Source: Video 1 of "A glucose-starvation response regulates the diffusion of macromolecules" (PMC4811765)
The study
The authors ask whether and how yeast cells change the physical properties of their interior, such as the movement of large particles and cell stiffness, when glucose is suddenly withdrawn.

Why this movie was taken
It belongs to a test of cytoplasm rigidity that looks at cell shape when the cell wall is removed. Budding yeast (S. cerevisiae, S288c background, MATa, bar1 deletion) were treated with the mating pheromone alpha-factor for 4-5 h to make elongated cells with mating projections (shmoos). This is the non-starved condition: cells were kept in glucose medium (SCD) for 1 h, then put in SCD with 1 M sorbitol and the wall-digesting enzyme zymolyase (200 µg/mL; the protocol uses 30 °C for 1 h). A single transmitted-light greyscale view, with no fluorescent marker. The paper does not explain the green box. 61 frames; frame interval, total time and scale are not stated. That filming took place during digestion is inferred from the protocol and frames.

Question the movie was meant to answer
What shape do non-starved shmoos take when their cell wall is removed?

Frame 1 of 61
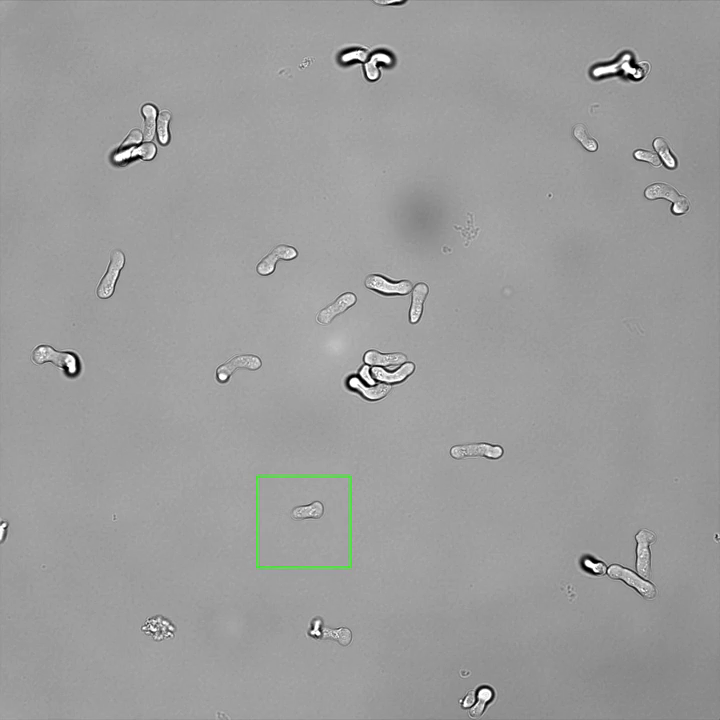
These budding yeast are shmoos: mating pheromone has arrested their division and polarised actin and secretion toward one site, so new wall was laid down there and each cell grew a projection. The frame shows the product, elongated cells that are often bent or waisted, with a rounded body at one end and a blunt projection at the other. A yeast cell normally holds such a shape because a stiff shell of glucan, mannoprotein and some chitin resists turgor pressure. Zymolyase cuts the β-1,3-glucan that bears the load, while 1 M sorbitol balances the osmotic pressure so that the exposed membrane should not burst. With the wall gone, a fluid interior should let membrane and cortical tension pull the cell toward a sphere; an interior that behaves like a solid could keep the elongated form. These cells had glucose, so they give the non-starved answer.

For now the shape is still held: nearly every cell is elongated with a smooth, continuous outline, and no whole cell has become a sphere. Enough wall probably remains to act as a mould. Digestion has probably begun, though, because a small shmoo at the bottom edge already carries a tiny bright bead at one end, possibly a first bleb. Granular interiors suggest vacuoles and other organelles. The very dark-edged cells probably tilt out of focus, and the ragged granular clump may be remains of lysed cells.

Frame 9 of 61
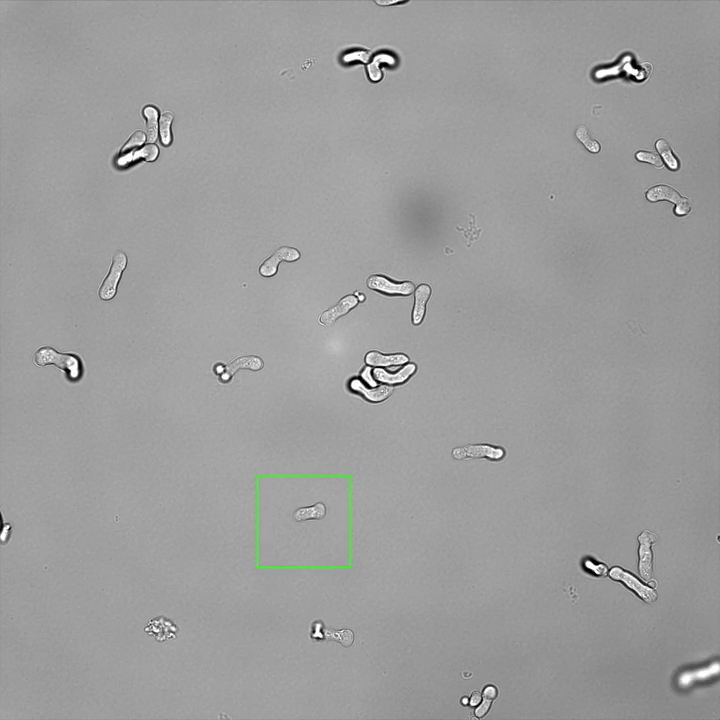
Zymolyase now seems to have breached the wall locally in a few shmoos, and the cell contents have begun to push out through the gaps. One cell near the centre gains small round bodies at one end about midway through the interval. A bent cell to its left then gains a new sphere beside an end that was already bright and rounded. Later a small bleb appears where two lower-right shmoos meet, probably at the lower end of the upright one. The bead on the small bottom-edge shmoo, present from the start, grows several-fold. This strengthens the earlier guess that digestion was under way.

The blebs are probably membrane-bounded cytoplasm driven out by residual turgor or by tension in the wall. Their roundness suggests that membrane tension sets the shape once the wall is gone, and that the material inside can flow. Small vesicles shed by damaged cells would look similar.

The parent bodies stay elongated, as does the boxed cell, so the remaining wall probably still moulds them. The openings lie at cell ends, perhaps where the wall is newer or thinner, but which end is the mating projection is unclear.

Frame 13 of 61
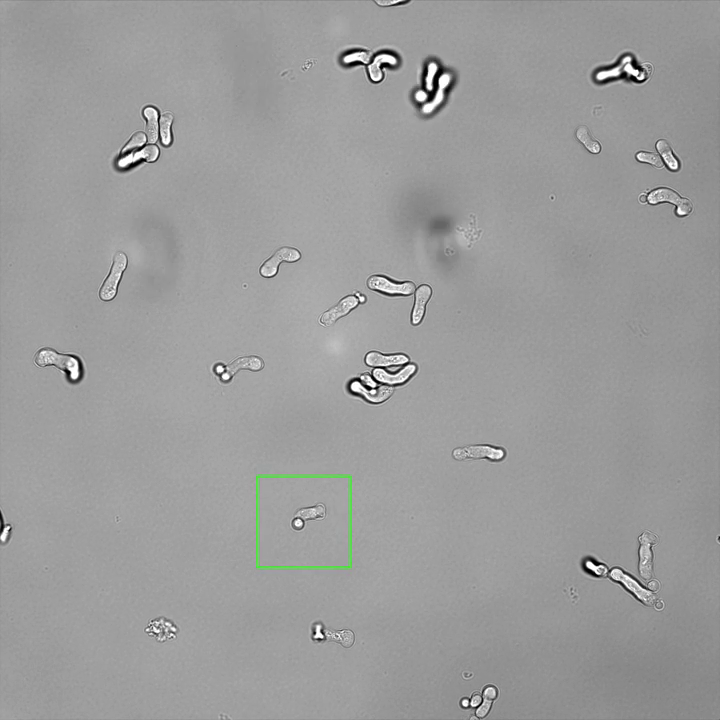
Wall failure is spreading from cell to cell, and the boxed shmoo is now losing its moulded form. A pale bleb appears at one end early in the interval, and by the next frame it is a crisp, refractile sphere. The sphere then enlarges more slowly, by about 15% in diameter over two frames, while the parent looks narrower and less smooth. This fast-then-slow course fits pressure-driven escape through a local gap, which probably slows as the pressure falls or the narrow opening limits flow. The body's roundness again suggests deformable contents under membrane tension, but it does not show whether a whole cell would round up.

The curved shmoo at upper right gains a bleb midway through the interval, and slightly later round bodies replace the wedge-shaped outline of the small cell inside the central cluster. The long lower-right shmoo gains a bleb at its own tip by the end, separate from the earlier one on its upright neighbour. The first blebs near the centre have hardly grown, and many shmoos remain intact, probably because their walls are being digested at different rates.

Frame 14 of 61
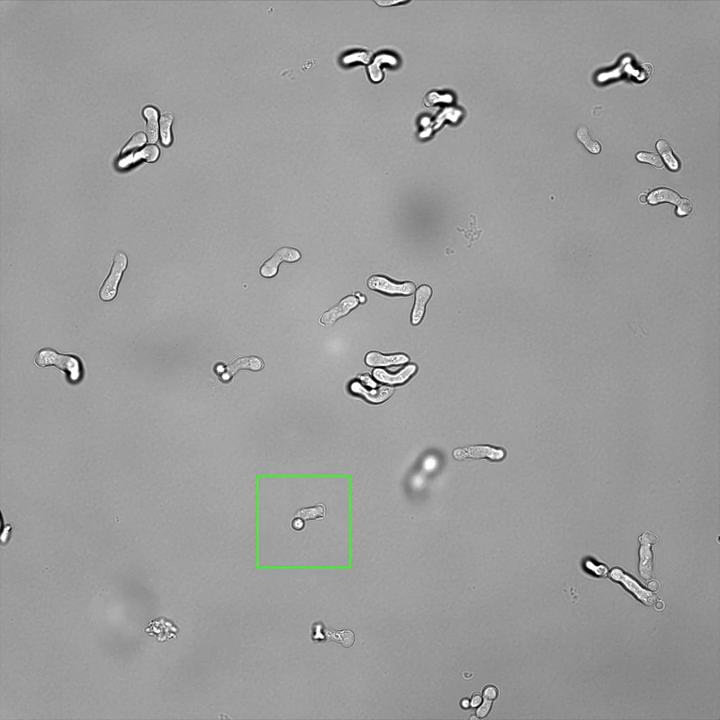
The attached shmoos and their extrusions barely change over this single frame step. The boxed cell keeps its round body and narrowed parent, and the blebbed cells near the centre and at lower right look the same. Escape of cytoplasm is therefore too slow to see in one step, which leaves open whether it has stopped or merely slowed. The parent stays elongated, probably because the wall that remains still holds it. Intact neighbours also keep their bends and waists, so digestion has not yet freed whole cells to show their own shape.

The one clear change is in the strongly defocused group near the top. It had only just drifted into view and now comes to rest lower down, its cells turned relative to one another and a round body already among them. Its altered outlines reflect settling and tilt, so they are weak evidence for rounding, although wall failure within the group before it arrived is likely. The blurred two-lobed object newly present right of centre is probably a cell drifting above or below the focal plane.

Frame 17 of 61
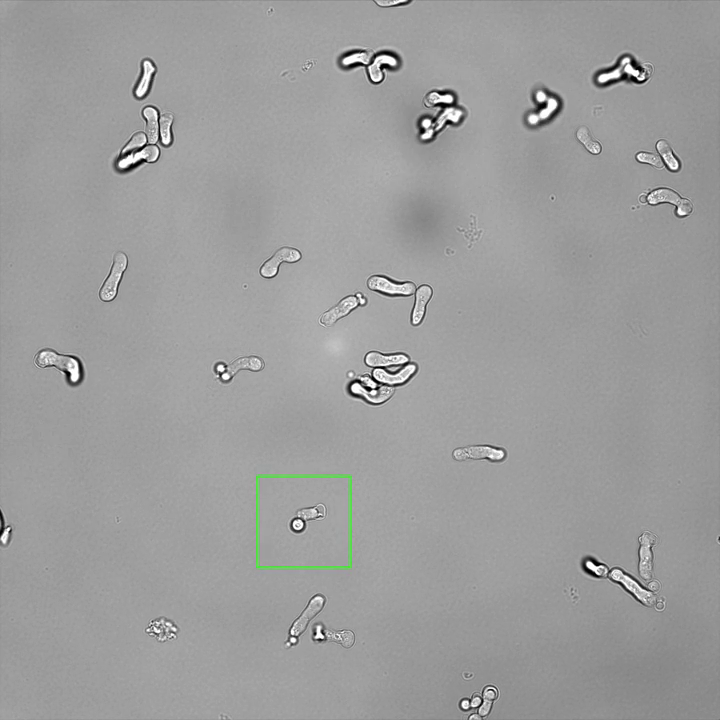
The boxed shmoo now seems to be slipping out of its wall. Its granular contents have a new curved edge set back from the end opposite the round body, leaving a clear, still-rounded cap that is probably empty wall. The extruded sphere widens by a little over a tenth in the same three frames and becomes sharper, so cytoplasm is still flowing through the opening: a slow, continuing escape after the first burst. If so, the remaining wall is holding the parent's elongated outline while the contents deform enough to pass a narrow gap. A swollen vacuole at that end could look similar.

A cell in the group at the bottom edge shows a similar inner arc at its rounded end, perhaps another withdrawal. A small round body appears beside the central cluster early in the interval but shifts from view to view, so it is more likely a loose or tethered vesicle than a fixed bleb. The elongated cell with small end bodies below the box drifted in and settled, so its blebs may have formed earlier. Most other attached shmoos keep their shape.

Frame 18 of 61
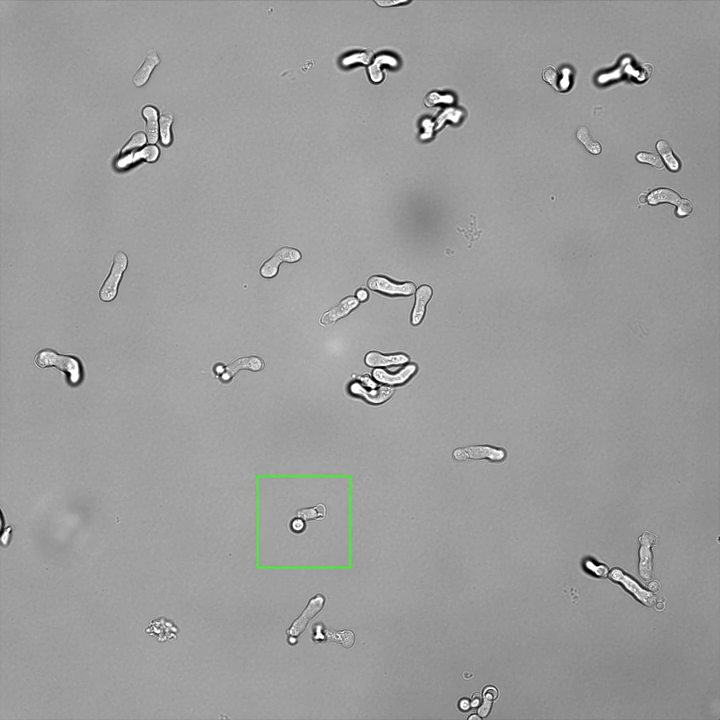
Extrusion takes a sudden step in two shmoos that had already leaked. The cell near the centre carried a cluster of little spheres at its end and now carries a single, larger, smooth one. The small blebs probably fused, or one was inflated by fresh cytoplasm as the others were absorbed or lost; a single frame step cannot separate these. In the bottom-edge group, the sphere on the small shmoo likewise swells abruptly, while its neighbour's contents draw farther back from their rounded end. Such jumps suggest that an obstruction gave way and let pressurised contents through. The rounded results fit fluid contents enclosed by tense membrane, while the parents' outlines stay in place, probably still held by remaining wall.

The elongated cell below the box keeps its end sphere, and the smaller body attached to it has probably only swung round, so fusion there is doubtful. The boxed shmoo keeps its round body and clear cap, so its withdrawal is slow at this timescale. The small body beside the central cluster has moved closer to it, as a loosely tethered vesicle would. The isolated cell at upper left and the pair at upper right look flatter and sharper because they have just drifted in and settled, not because they changed shape.

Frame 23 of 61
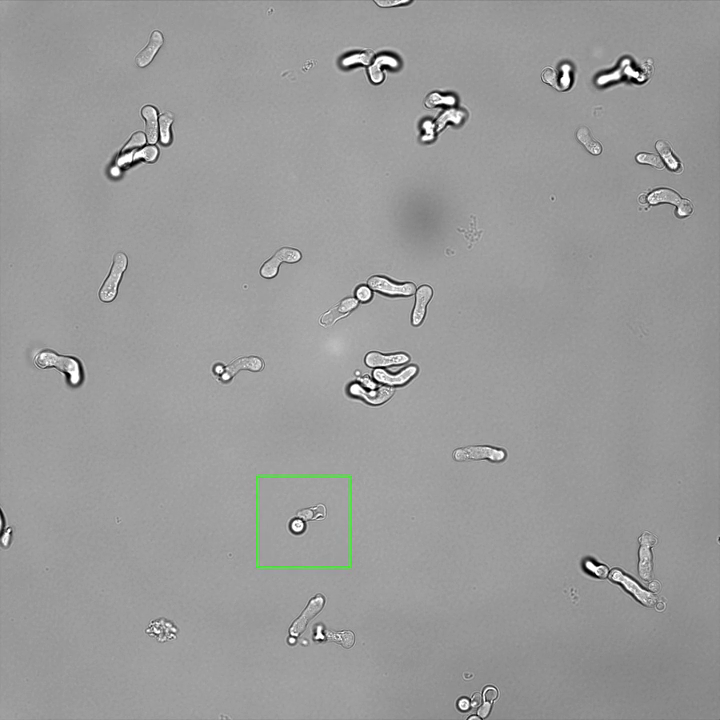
The shmoo near the centre is now slipping out of its wall as the boxed cell did. Early in the interval its granular contents draw away from the far end, and they now sit near the opening while the round body outside has grown. The vacated part keeps a thin, elongated outline, most likely wall remnant. The boxed cell's clear region has lengthened too, and its sphere has widened by about a tenth, making a swollen vacuole a less likely explanation. So the wall remnant holds the long outline, while the emerging cytoplasm deforms and rounds up, as expected of flowing contents under membrane tension. Flow is probably driven by residual pressure and by tension pulling material into the larger sphere.

In the bottom group, the clear space inside the rounded end has deepened. The small shmoo beside it is nearly emptied: the body left inside its casing shrinks to a small plug while its large sphere outside persists, the same transfer in a smaller cell. A bright round body appears midway at the end of the tilted upper-left shmoo and persists, probably a new extrusion. At upper right, a rounded end turns ragged only in the last frame, possibly as its wall opens. Many other shmoos still hold their shape.

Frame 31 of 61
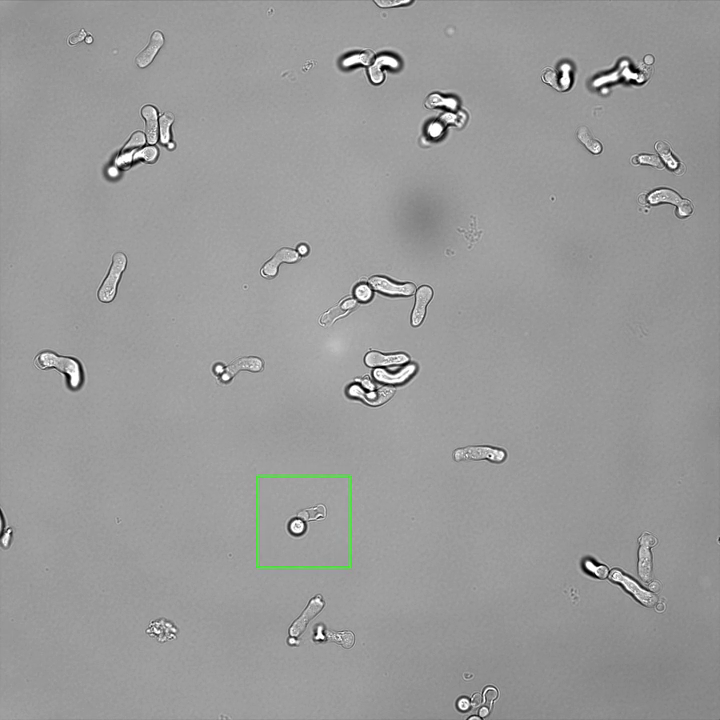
The bent shmoo above the centre now goes from an intact outline to wall failure, and its contents respond along its whole length. A round body appears at one end between two successive views, and soon afterwards a curved edge pulls back inside the opposite end, leaving a small clear cap. That order suggests cytoplasm shifts toward the opening, even around the bend, rather than staying set in the old shape. Shrinkage in sorbitol could also pull the membrane off the wall, but would not by itself explain the extrusion.

The boxed cell and the one near the centre keep draining slowly: their spheres have grown slightly, while the granular material left inside has shrunk toward the opening. The remaining casings stay elongated, strengthening the view that wall, not cytoplasm, holds the shmoo form.

New round bodies also appear at the upper-left and upper-right groups, and a bright one swells in the defocused group near the top, probably further extrusions. Several shmoos remain intact, so digestion is still uneven.

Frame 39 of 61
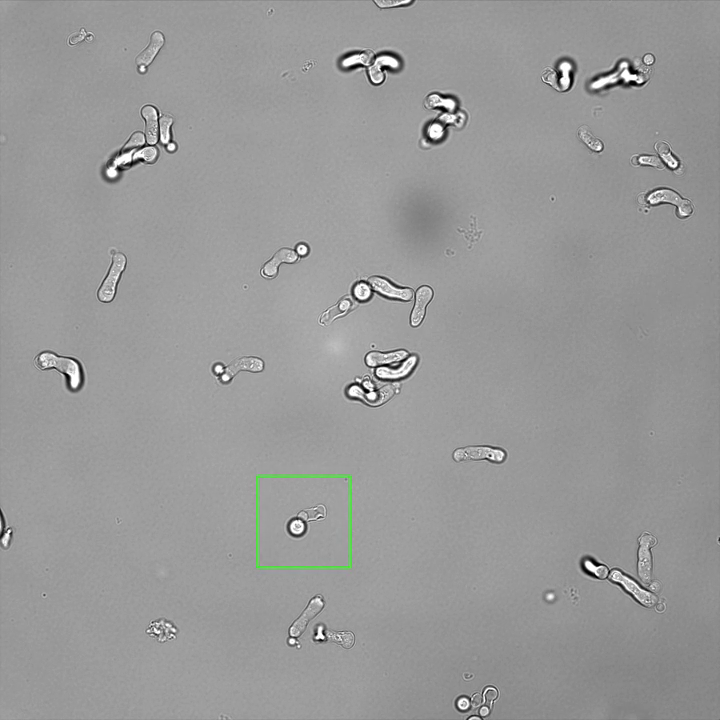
Cytoplasm left behind inside the wall of the shmoo near the centre now rounds up on its own. Early in the interval this remnant stops being a stretched plug reaching toward the opening and becomes a compact, nearly round body, apparently separated from the large sphere outside. The connecting neck probably pinched off, leaving membrane tension to pull the isolated piece toward a sphere, and the outer sphere then hardly grows. The empty casing around it stays long, which is the clearest sign yet that the wall, not a set cytoplasm, carries the shmoo form. A remaining vacuole, or a neck out of focus, could look similar.

Previously intact shmoos are also giving way at their ends: the solitary one at upper left gains a small bright sphere late, the straight one at far left shows a faint bud-like bleb by the end, and the lowest cell of the central cluster gains small round bodies at one end. The boxed cell keeps draining slowly. Its sphere widens by about 6%, or roughly a fifth in volume, while the remnant at the opening shrinks and rounds, so its neck is probably still open.

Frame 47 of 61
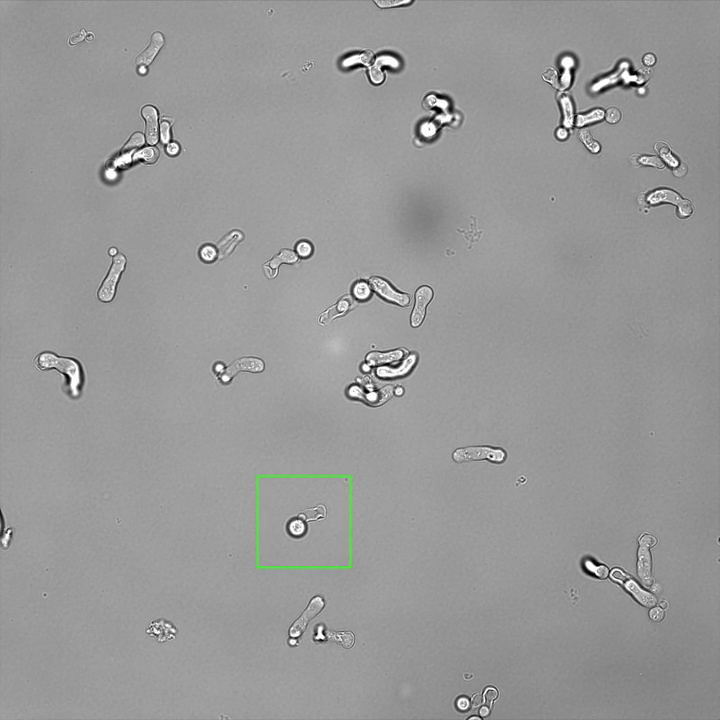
Withdrawal from the wall is now a repeated pattern: in at least two more shmoos, the contents leave the far end as the round body at the opening grows. In the long lower-right shmoo, a second bleb emerges beside the old tip bleb, which stays small, and within a few frames swells into a much larger sphere. A curved edge pulls back at the other end over the same frames, leaving a clear, wall-shaped cap. The bent shmoo above the centre keeps only a shallow cap at first, then its contents jump back toward the bend in a single step as its sphere enlarges. This coupling suggests that cytoplasm flows along the cell and through a narrow gap, probably driven by residual pressure and membrane tension, as the remaining wall keeps its form. The jumps suggest that the gap widens or a blockage gives way.

The straight far-left shmoo's faint bleb is now a distinct sphere, and others enlarge at upper left and right. In the central cluster the upper shmoo gains a bright sphere at its end and the lowest cell's bead grows. The boxed cell still drains slowly: its sphere widens by about 6% as the remnant dwindles. The new upper-right group and the sphere with a pale casing left of the bent shmoo drifted in with extrusions already formed.

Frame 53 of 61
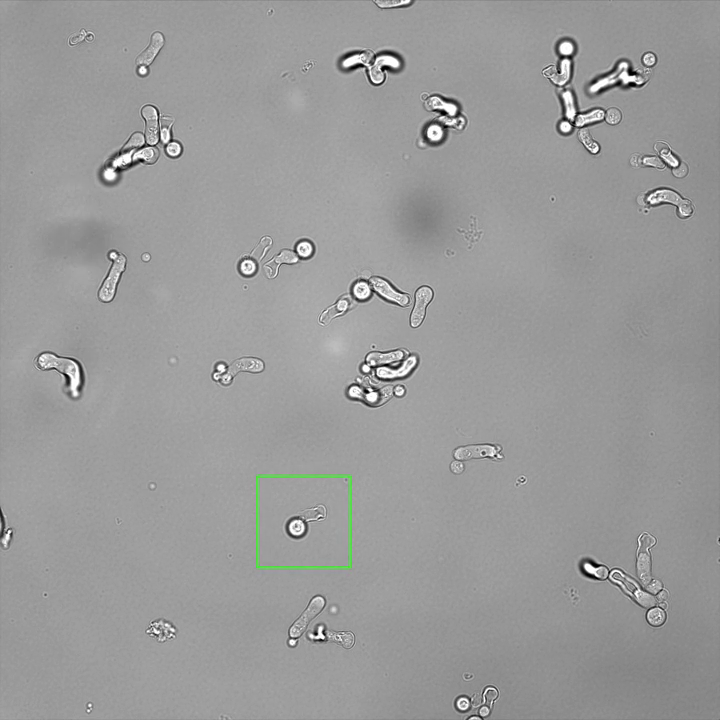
Extruded cytoplasm can now be seen to seal itself off. The far-left shmoo's sphere comes free about midway and drifts beside it intact, then a new bleb forms at the same end. The neck probably pinched off, membrane resealed on both sides, and remaining pressure pushed out more cytoplasm through the still-open wall.

In the long lower-right shmoo the clear casing lengthens as its sphere grows. Its upright neighbour now repeats the pattern, emptying at the top while a new, larger round body appears at its lower end beside the small bleb it has carried since early on. A shmoo in the upper-left group also leaves a longer clear end. These additions support flow toward the opening inside a wall that keeps the old form.

The horizontal shmoo right of the box fails too: a sphere appears at one end, and soon afterwards its contents draw back from the other, where a ragged clear outline remains. That ragged end is probably crumpled empty wall and not a second opening. In the boxed cell the remnant at the opening shrinks to a speck while the sphere widens slightly, so its contents have almost entirely left the casing. A few shmoos remain intact.

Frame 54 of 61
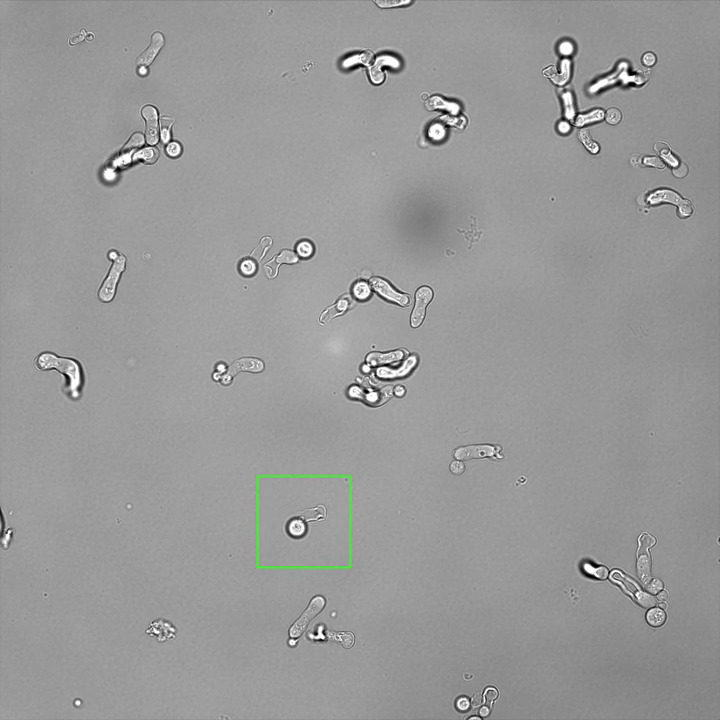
The small piece of cytoplasm shed by the far-left shmoo loses most of its contrast in one frame step. Its crisp, refractile sphere becomes a pale, thin-edged ghost in almost the same place. The free piece has already paled and brightened while drifting beside its parent, so the likeliest reading is that it has bobbed out of the focal plane; the attached parent stays sharp because it does not move. Lysis would look similar at first, since a ruptured or leaky membrane would let the dense contents escape until the interior matched the medium optically. One step cannot exclude it, but a ruptured piece would have to stay pale.

The new bleb on the same parent persists. The boxed cell, the draining lower-right pair and the other spheres barely change, so emptying remains slow on this timescale and elongated casings still outlast the contents that left them.

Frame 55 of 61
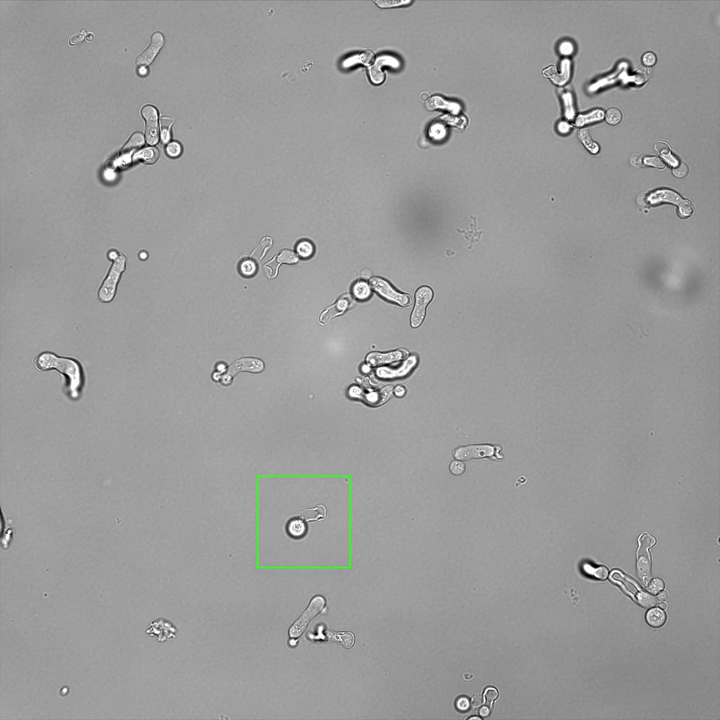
The free fragment beside the far-left shmoo is intact: where only a pale ghost remained, there is again a compact, highly refractile sphere, almost in the same place. A ruptured fragment could not recover the dense contents it had lost, so the piece had probably drifted out of the focal plane and back while the attached parent stayed sharp, unless a different sphere moved into the spot. If it is the same piece, the pinched-off cytoplasm did reseal, and it keeps a round form with no wall around it.

The attached shmoos barely change. The boxed cell and the lower-right pair keep their spheres and clear casings, and the new bleb on the far-left parent persists, so emptying is too slow to see over one step. The blurred object newly present at right is probably a cell drifting through out of focus, not a local response.

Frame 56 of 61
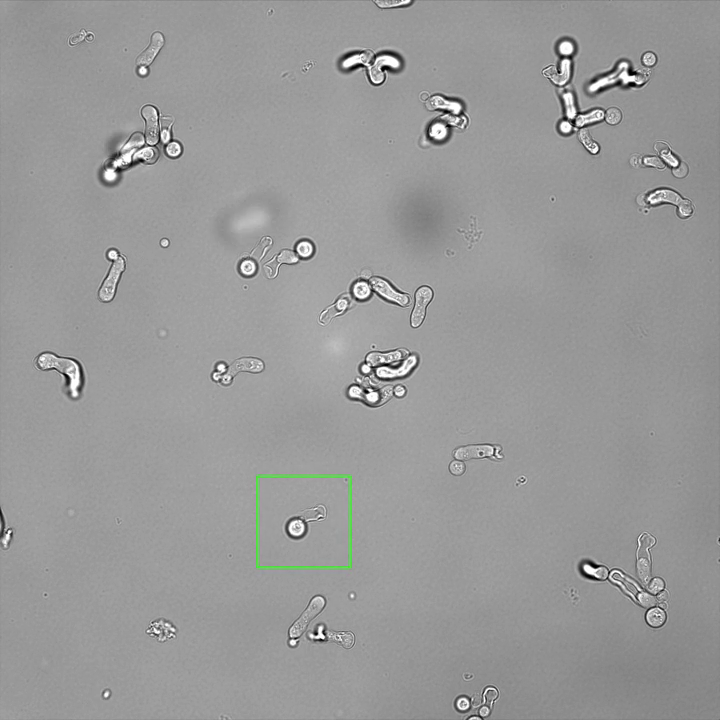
The fragment of cytoplasm shed by the far-left shmoo is now drifting away from its parent and is still round. It has moved farther off and looks a little paler, while the attached parent stays equally sharp, as expected for a small free body moving through the focal plane. With no parent wall around it, its roundness fits a resealed membrane under tension enclosing deformable contents.

The new bleb on that parent is still being fed: it widens by about a tenth in this step, more than in the steps before, and a thin clear outline begins to show beside the opening. More cytoplasm is therefore probably passing through the gap as the contents start to leave the wall. The boxed cell and the lower-right pair keep their spheres and elongated casings, and any emptying there is too slow to see in one step. The blurred body above the two drained shmoos left of centre and the small sphere below the box probably drifted in, because other loose bodies also move while attached cells stay put.

